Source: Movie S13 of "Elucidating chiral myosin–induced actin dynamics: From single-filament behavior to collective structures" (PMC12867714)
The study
The authors use purified proteins, with no cells, to study how the motor domain of a fast plant myosin (Chara corallina myosin XI) moves actin filaments, singly and at high density. The myosin is fixed on a coverslip, filaments are allowed to bind to it without ATP, unbound filaments are washed away, and ATP is added to start movement ("Bausch condition", moderately high actin density).

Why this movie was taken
It is one of a pair on encounters between single filaments and already formed actin rings (ACRs in the paper). Here the filament approaches against the direction of the ring's rotation. Fluorescence microscopy, one panel: white/grey is fluorescently labelled actin. Only a small fraction is labelled, so that single filaments can be followed; most of the actin present is not visible. A red circle appears in the frames, presumably marking the filament of interest (not explained in the caption). A clock is printed at top right; its zero is not stated. The file opens with a title card. Shown in real time. Scale bar 10 µm.

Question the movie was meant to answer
What happens to the filament when it meets the ring?

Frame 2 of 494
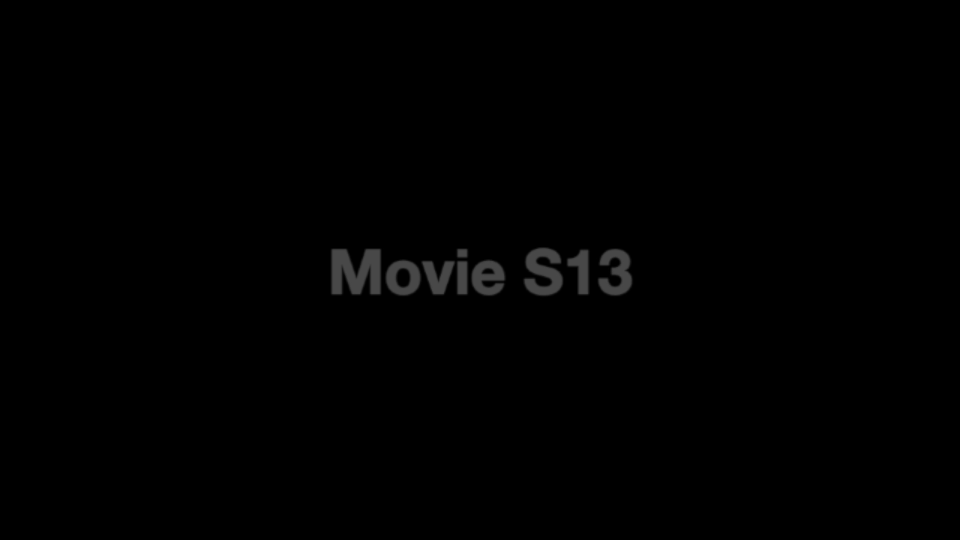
The system is a minimal one: purified actin filaments and the motor domain of *Chara* myosin XI, the motor family that drives the very fast cytoplasmic streaming of this alga. The motors are fixed to glass. Each binds actin, swings, and lets go when it binds fresh ATP. Because myosin XI steps toward a filament's barbed end, anchored motors should push each filament along with its pointed end leading. Filaments have no steering of their own, so their paths depend on the motors and on contacts with neighbours. The paper's title indicates that the motor adds a chiral bias, which could help crowded filaments curve together into rings that rotate one way.

A ring is probably a dense stream of filaments with largely shared polarity, kept going by continuous ATP use. The experiment tests how it treats a filament arriving against its rotation. That filament might cross over, stall, buckle, break, or be bent around to join the flow. Sparse labelling lets one filament be followed, but it may also hit actin we cannot see.

This frame is only the title card, so it shows no actin and says nothing yet about the ring, its rotation or the filament.

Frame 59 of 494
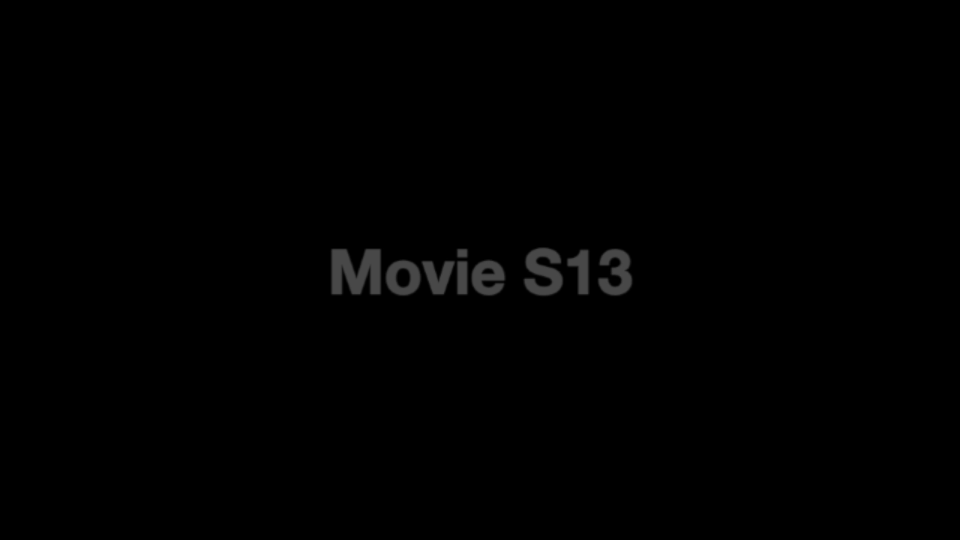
No actin has come into view yet: the title card brightens and then fades over this interval, so the movie still says nothing about the ring, its rotation or the approaching filament. The fade suggests that the recording is about to begin.

When it does, the first thing to establish is which way the labelled filaments in the ring travel, because only that shows the incoming filament is really moving against the flow. A filament's direction of gliding also reports its polarity, since anchored myosin XI should drive it pointed end first. A filament meeting the ring head-on is therefore probably antiparallel to the actin there, and the motors beneath it would keep pushing it forward while contacts with the oncoming filaments push its tip aside.

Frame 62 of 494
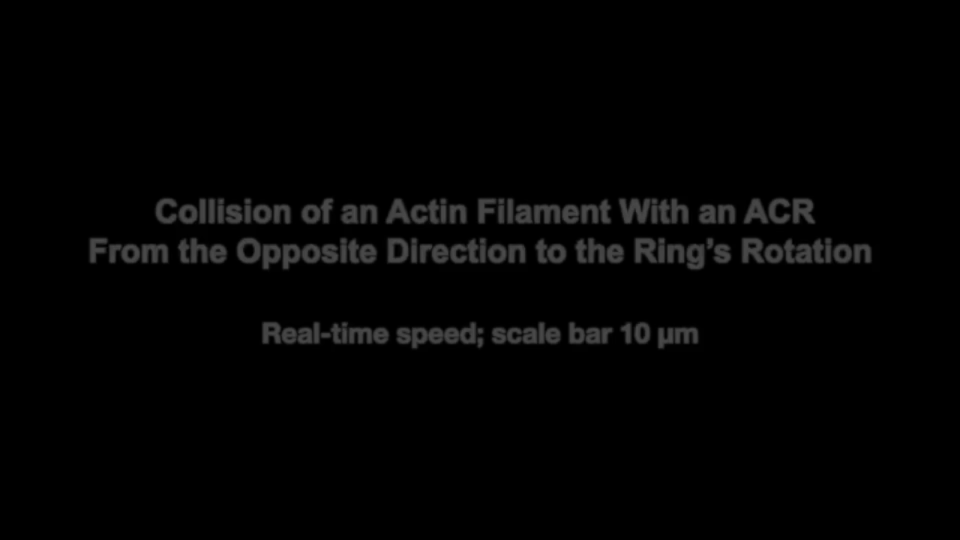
Still no actin is in view: a second title card follows the first, so my reading that the recording was about to begin was premature. The card calls the event a collision with a ring turning the opposite way, which is the authors' description and not yet something this movie shows.

Real-time playback matters for the biology, because the speed of each filament will report motor output directly. Full-length *Chara corallina* myosin XI is estimated at roughly 20 µm/s, but the motor domain alone, without its lever arm, moved actin at about 4.7 µm/s at 25 °C (PMC8872768), and that is the construct used here. At a few micrometres per second, a filament would need two seconds or more to cover the length of the 10 µm scale bar, so contact with the ring could last several seconds. A slowdown at the ring would suggest resistance from oncoming actin, whereas a steady speed with a changed heading would suggest that the filament is steered while its motors keep driving it.

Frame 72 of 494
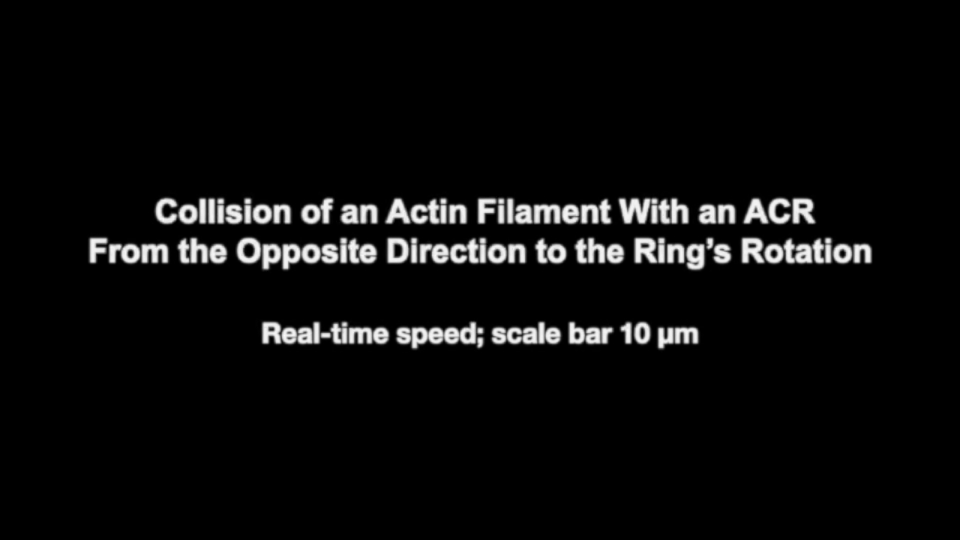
No actin is visible yet: the same title card only brightens to full strength, so the filament, the ring and its rotation remain unobserved, and none of the possible outcomes has gained or lost support.

One point is worth holding in mind for the encounter itself. In a ring where few filaments are labelled, the incoming filament will probably meet mostly unseen actin, so its tip could bend or stall with no labelled neighbour touching it. Such a bend could come from hidden oncoming filaments, but also from the motor's own chiral bias or from chance in which motors hold the leading tip. A turn that begins just where the filament reaches the ring's path would favour contact; a gradual curve that starts well before it would favour the motors, or unlabelled actin outside the ring.

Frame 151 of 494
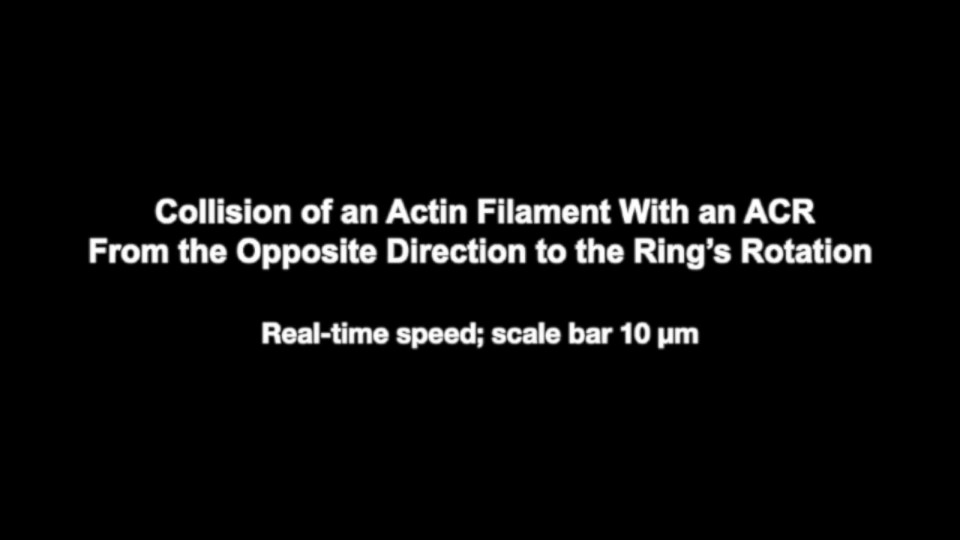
The actin and myosin have still not been shown: the same title card holds unchanged throughout this interval, so the filament's approach, the ring's rotation and the outcome of their meeting all remain open. The wait belongs to the presentation and says nothing about how long the proteins take to act.

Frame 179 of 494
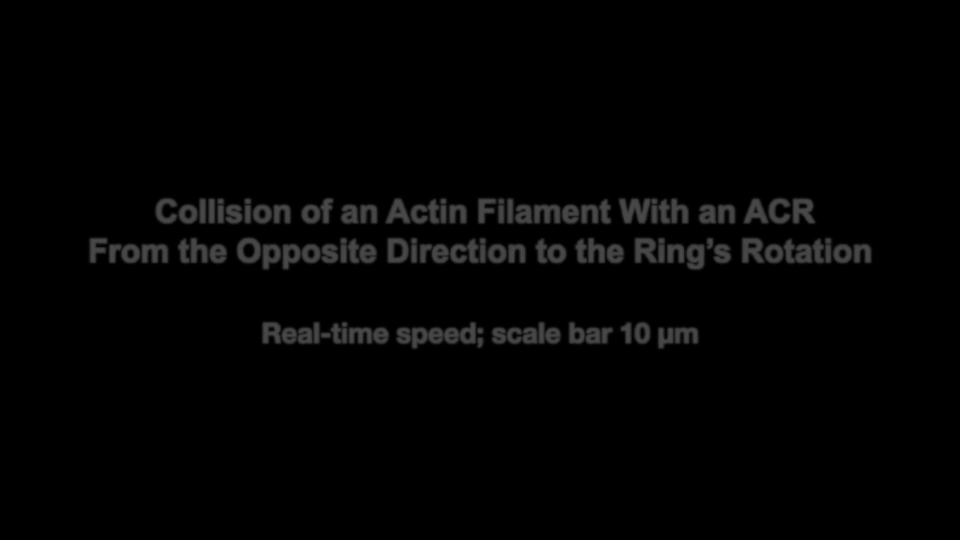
The actin and its motors remain out of view: the second title card only fades here, so nothing has yet been learned about the filament, the ring or their meeting. The recording may follow, though an earlier fade led only to another card.

When filaments do appear, the ring should be read as a moving population rather than a solid object. If its labelled members keep circulating while the ring holds its place, the structure is a steady flow, with motors spending ATP throughout. An incoming filament would then meet many brief contacts instead of a wall, and since each anchored motor probably holds actin only briefly in every cycle, its leading tip could be deflected between attachments. That is expectation, not observation.

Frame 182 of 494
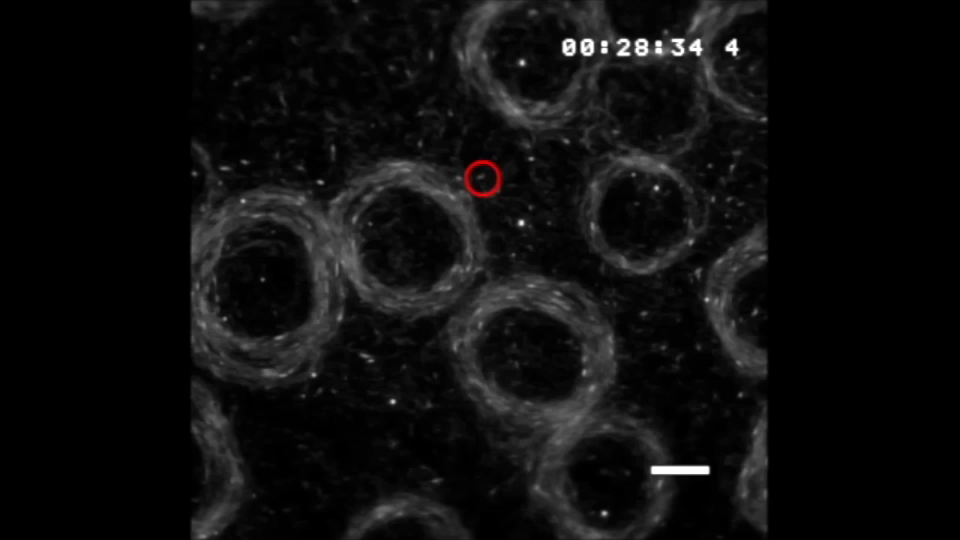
The motors and actin have already organised themselves into many rings, so the movie opens on an established pattern. Each ring is a band several micrometres wide, made of filaments lying along its circumference, around a centre holding only scattered labelled actin. The labelled filaments are mostly a micrometre or a few long, while a ring spans roughly 20 to 25 µm. No single filament could encircle it, which supports the idea of a collective stream; alignment alone, however, does not show polarity or rotation.

The marked filament is a short, faint one just outside the shoulder of a ring, in sparsely labelled surroundings. It has not visibly entered the band, and one still moment cannot give its heading. Several rings touch; if neighbours rotate the same way, as a shared chiral bias would predict, their streams should run opposite ways at the contact, yet the rings remain distinct.

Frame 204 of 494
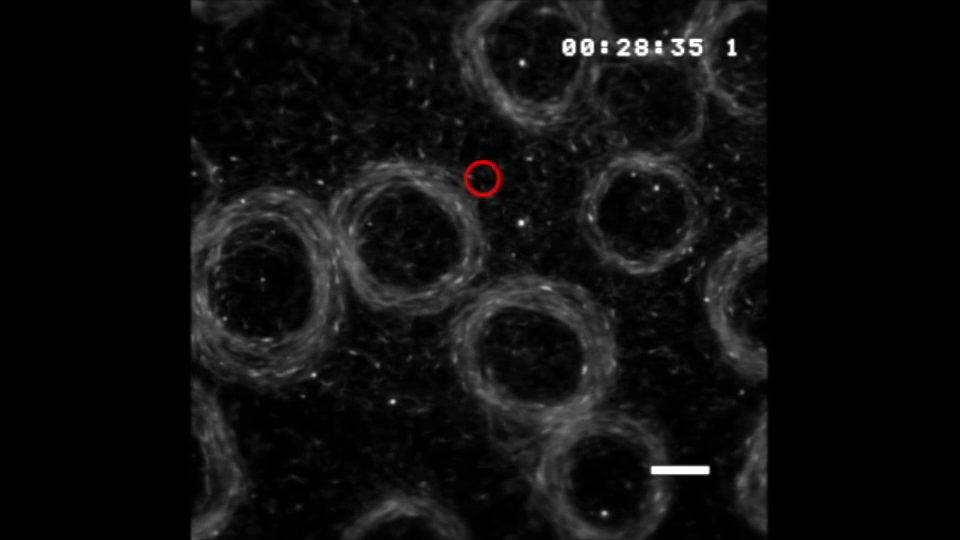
The myosins keep the actin moving while the rings hold their shape and place, which supports the earlier view of a ring as a steady flow. The ring just below the marked one gives the clearest reading: its labelled filaments circulate clockwise at about 3 µm/s. The marked ring's upper arc is less simple, because labelled filaments glide along it both ways. A few bright spots between and inside the rings do not move at all; these are probably actin clumps or stuck filaments, and they show that the field is not drifting.

The marked filament glides toward the nearest ring, from the middle of the circle to its ring-facing edge, about 2 µm in 0.7 s. At 2.6 µm/s it is about as fast as the filaments inside the rings and not far below the roughly 4.7 µm/s reported for this motor domain (PMC8872768). Nothing therefore suggests that it is being held back, and it has not yet reached the band.

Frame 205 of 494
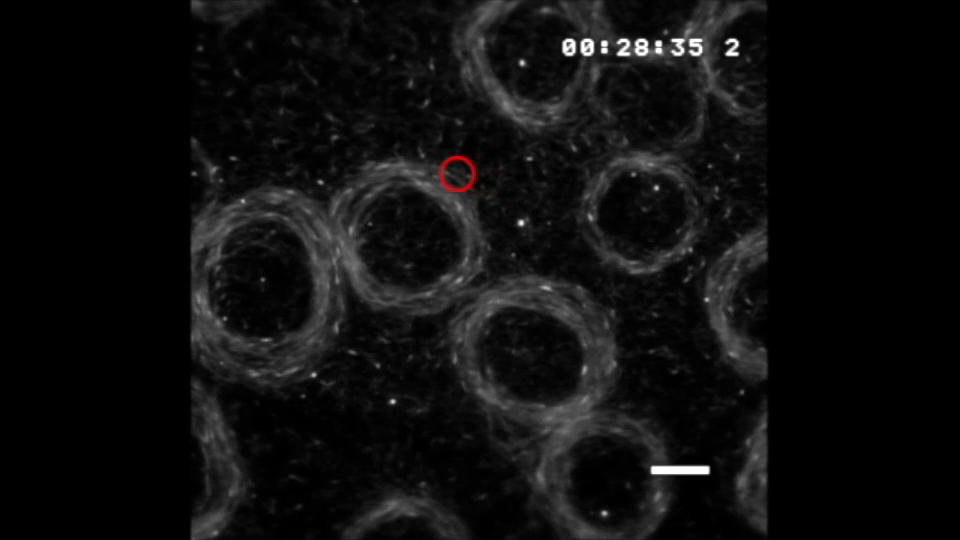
The actin has not visibly moved in this brief interval, at most about 0.1 s by the clock: labelled filaments in the bands and between the rings keep the same positions. What changes is the authors' marker, which steps about 4.5 µm closer to the ring. That jump is not a burst of motor-driven movement. The marked filament now sits just inside the trailing edge of the new circle, so the marker is placed ahead of it on the path it is about to take.

Marker steps therefore do not measure distance travelled. The filament itself has covered only about 2 µm since the recording opened.

The faint segments farther into the circle, at the band's outer edge, are other filaments. They lie obliquely, nearly along the band's local direction, which suggests that the marked filament will also meet the ring at a glancing angle. Myosins could then keep propelling it while neighbouring actin guides it, but no deflection is visible yet.

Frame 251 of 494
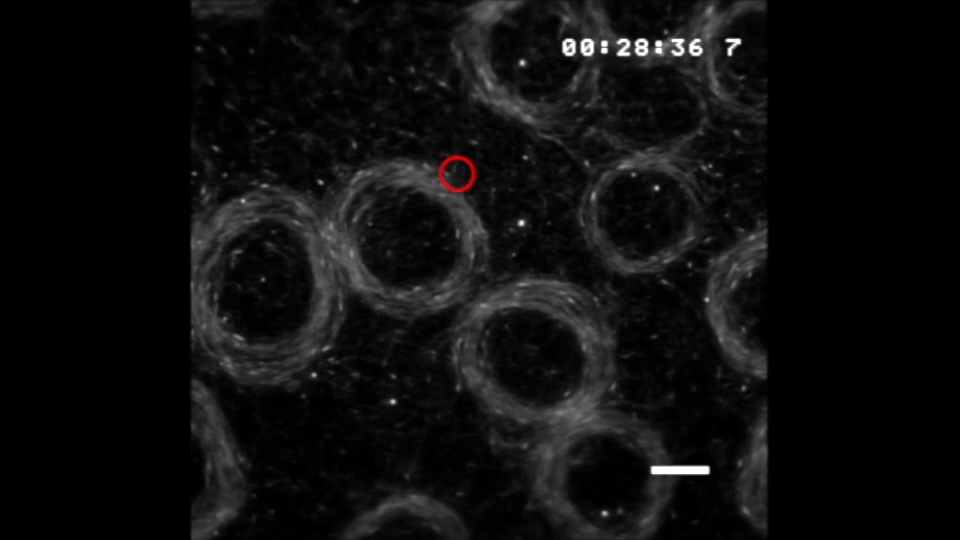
The marked filament reaches the ring and keeps gliding. Over 1.5 s it crosses the stationary circle along the band's outer edge, about 4 µm at 2.7 µm/s, with no clear loss of speed as it arrives. It does not turn back or plunge into the band. It is faint, and around the middle of the crossing it is briefly hard to separate from its neighbours, but its position before and after fits one steady path. A fainter, steeper segment that appears in the circle late on, pointing outward from the ring, does not lie on that path and is probably another filament.

Two labelled filaments run ahead of it the same way along the rim, at about 3 µm/s, so the outermost actin here is not a uniform opposing stream.

Elsewhere, a thin strand extends from the uppermost ring toward its smaller neighbour late in the interval. Filaments are probably leaving along a tangent, suggesting that rings can exchange actin while keeping their form.

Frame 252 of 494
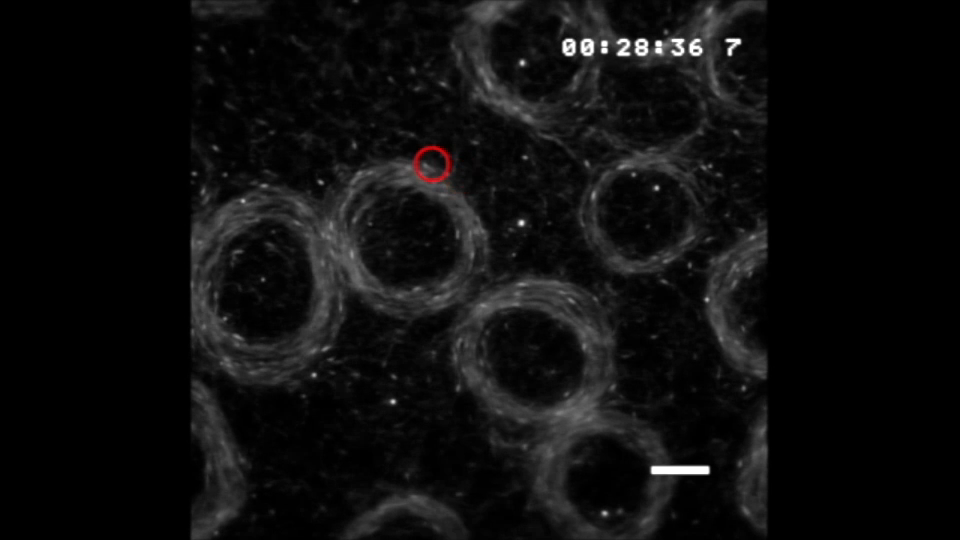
The actin has not visibly advanced: the clock is unchanged and the rings' filaments keep their positions. Only the authors' marker has moved, stepping nearly 5 µm along the outer edge of the ring. It again lands ahead of the marked filament, which is now at the circle's trailing edge; the short, faint segment already inside the circle is one of the filaments running ahead of it.

The marked filament has neither crossed the band nor been thrown off, but glides along its edge. Its direction is counterclockwise around this ring. If the ring's main flow is clockwise, like that of the ring below, the filament is running against it, as the authors state. Myosins supply the propulsion, and contact with the outermost actin probably keeps it following the rim, yet its pace shows no sign of a brake.

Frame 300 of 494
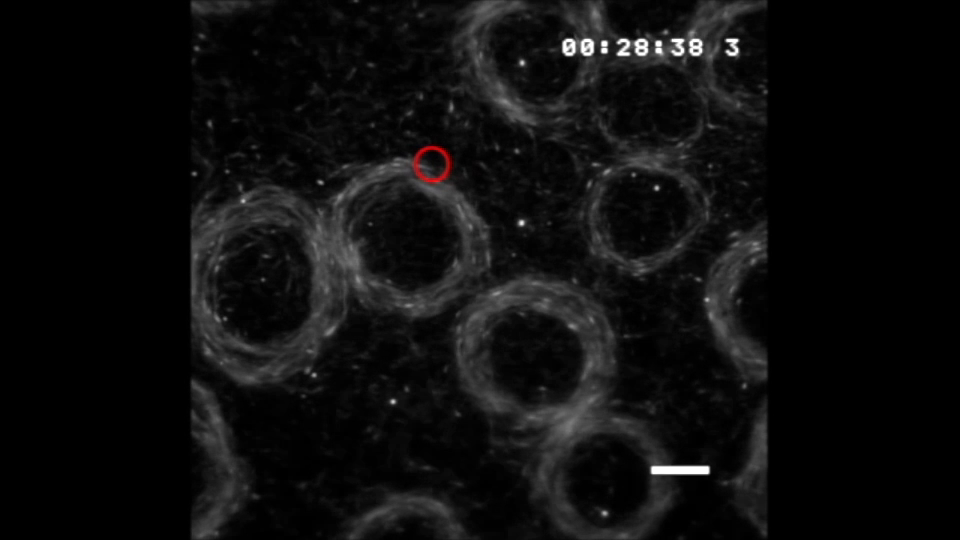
The marked filament glides steadily across the circle while the marked ring neither opens nor deforms. In 1.6 s it enters from the trailing side, passes the centre and reaches the leading side, about 5 µm at close to 3 µm/s. It lies along the band's outer edge throughout and keeps its heading, with no stall, buckling or breakage. That is as fast as the filaments in neighbouring rings, so contact with oncoming actin, labelled or unseen, costs it no measurable speed. A loose, side-by-side contact could explain this: its own motors drive it along the edge while few filaments stand directly in its way.

Elsewhere the rings do remodel. The strand reaching from the uppermost ring toward its smaller neighbour thins and is almost gone by the end, so that link was transient. The smaller ring becomes more angular and bulges slightly on its far side; it may have taken up some of that actin, though the transfer itself cannot be followed.

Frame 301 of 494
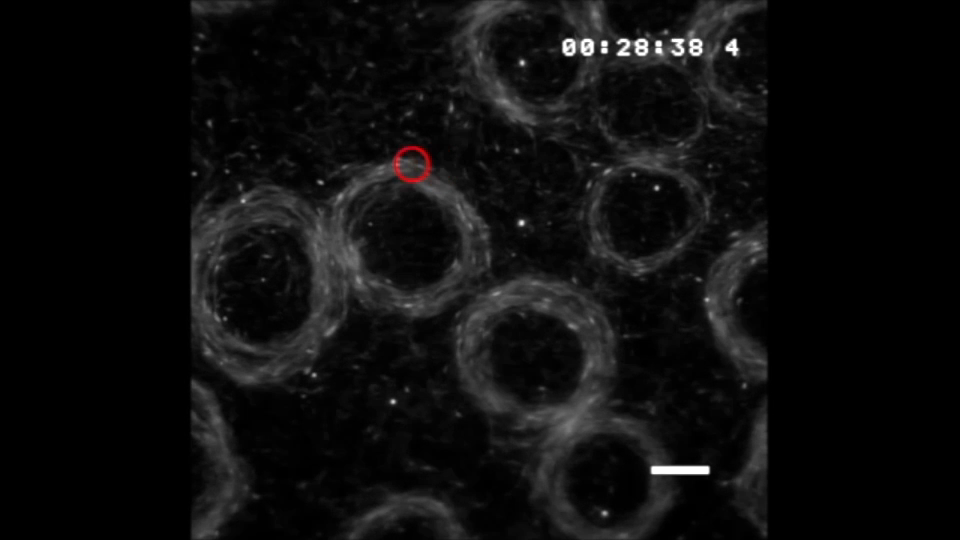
The marked filament keeps its course along the rim. The actin itself has barely moved in this 0.1 s, but the authors' marker steps another 3.3 µm or so in the same direction as before, and now sits on the band. The slightly oblique segment that lay on the leading side of the old circle is the marked filament, and it appears again on the trailing side of the new one.

The filament has come to the part of the rim where the diffuse glow of labelled ring actin reaches the edge, and a brighter labelled segment lies just ahead of it within the circle. The next moments can therefore show whether it passes actin in the ring's outer lane or is stopped there.

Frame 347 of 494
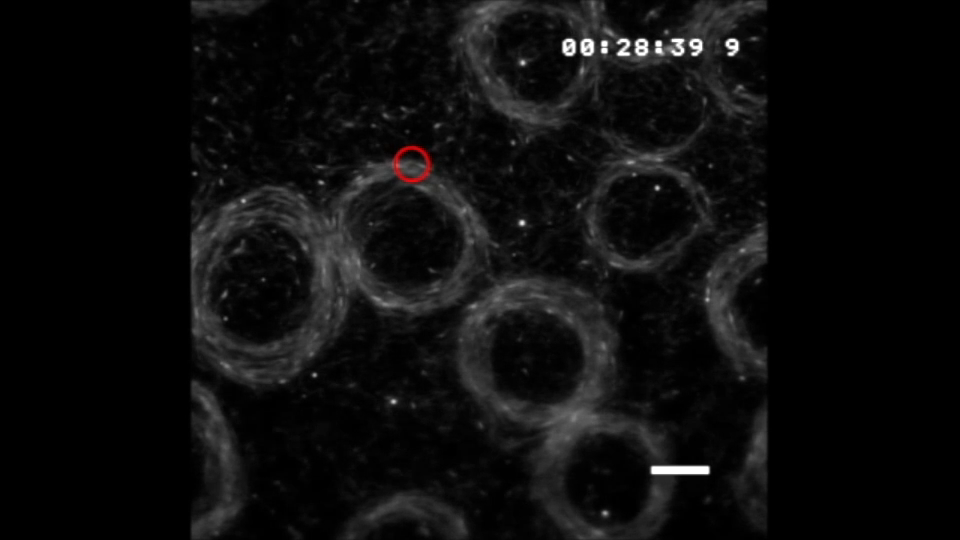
The marked filament meets an oncoming labelled filament on the rim and probably passes it. About half a second into this 1.5 s interval, a brighter segment moving clockwise overlaps it inside the circle. Afterwards one segment continues clockwise and another continues along the marked filament's line, each at its previous speed of close to 3 µm/s. A simple crossing explains this best, though a mutual reversal would leave the same picture. In a dense assay with another myosin, single two-filament collisions likewise affected alignment only weakly (PMC5489493). The oncoming segment also shows directly that ring actin here flows against the marked filament. No buckling or breakage is visible.

On the flank facing the lower neighbouring ring, a thin strand briefly splays outward along a tangent, then shortens and fades. Its filaments have probably left the band or been guided back into it. On the opposite flank, an inward bulge where two rings touch is smoothed away. Continuous myosin propulsion, with filaments aligning through contact, could restore a compact band this way. The faint ring beside the uppermost one dims somewhat along its lower side.

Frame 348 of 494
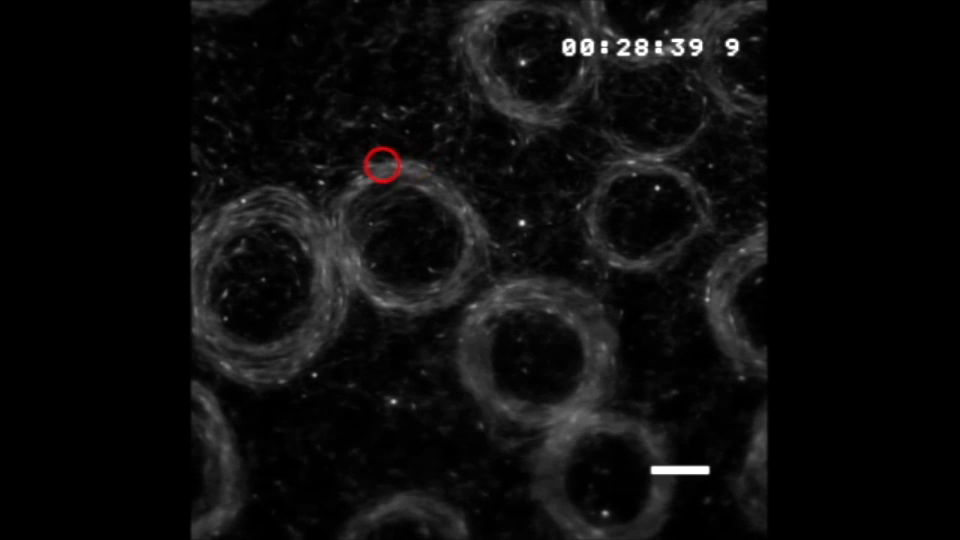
The marked filament keeps moving along the ring's rim and has not been held there. The actin itself does not visibly change between these two frames, and the clock reads the same, but the authors' marker steps about 5 µm farther along the same edge, toward the neighbouring ring that touches this one. A small bright segment at the trailing side of the new circle, on the outermost part of the band, fits the marked filament's line and timing.

Its position shows how it travels: at the band's outer margin, lying along the rim, not across it. Its myosins drive it, while neighbouring outer filaments probably guide its heading. It follows the ring without having joined the clockwise flow.

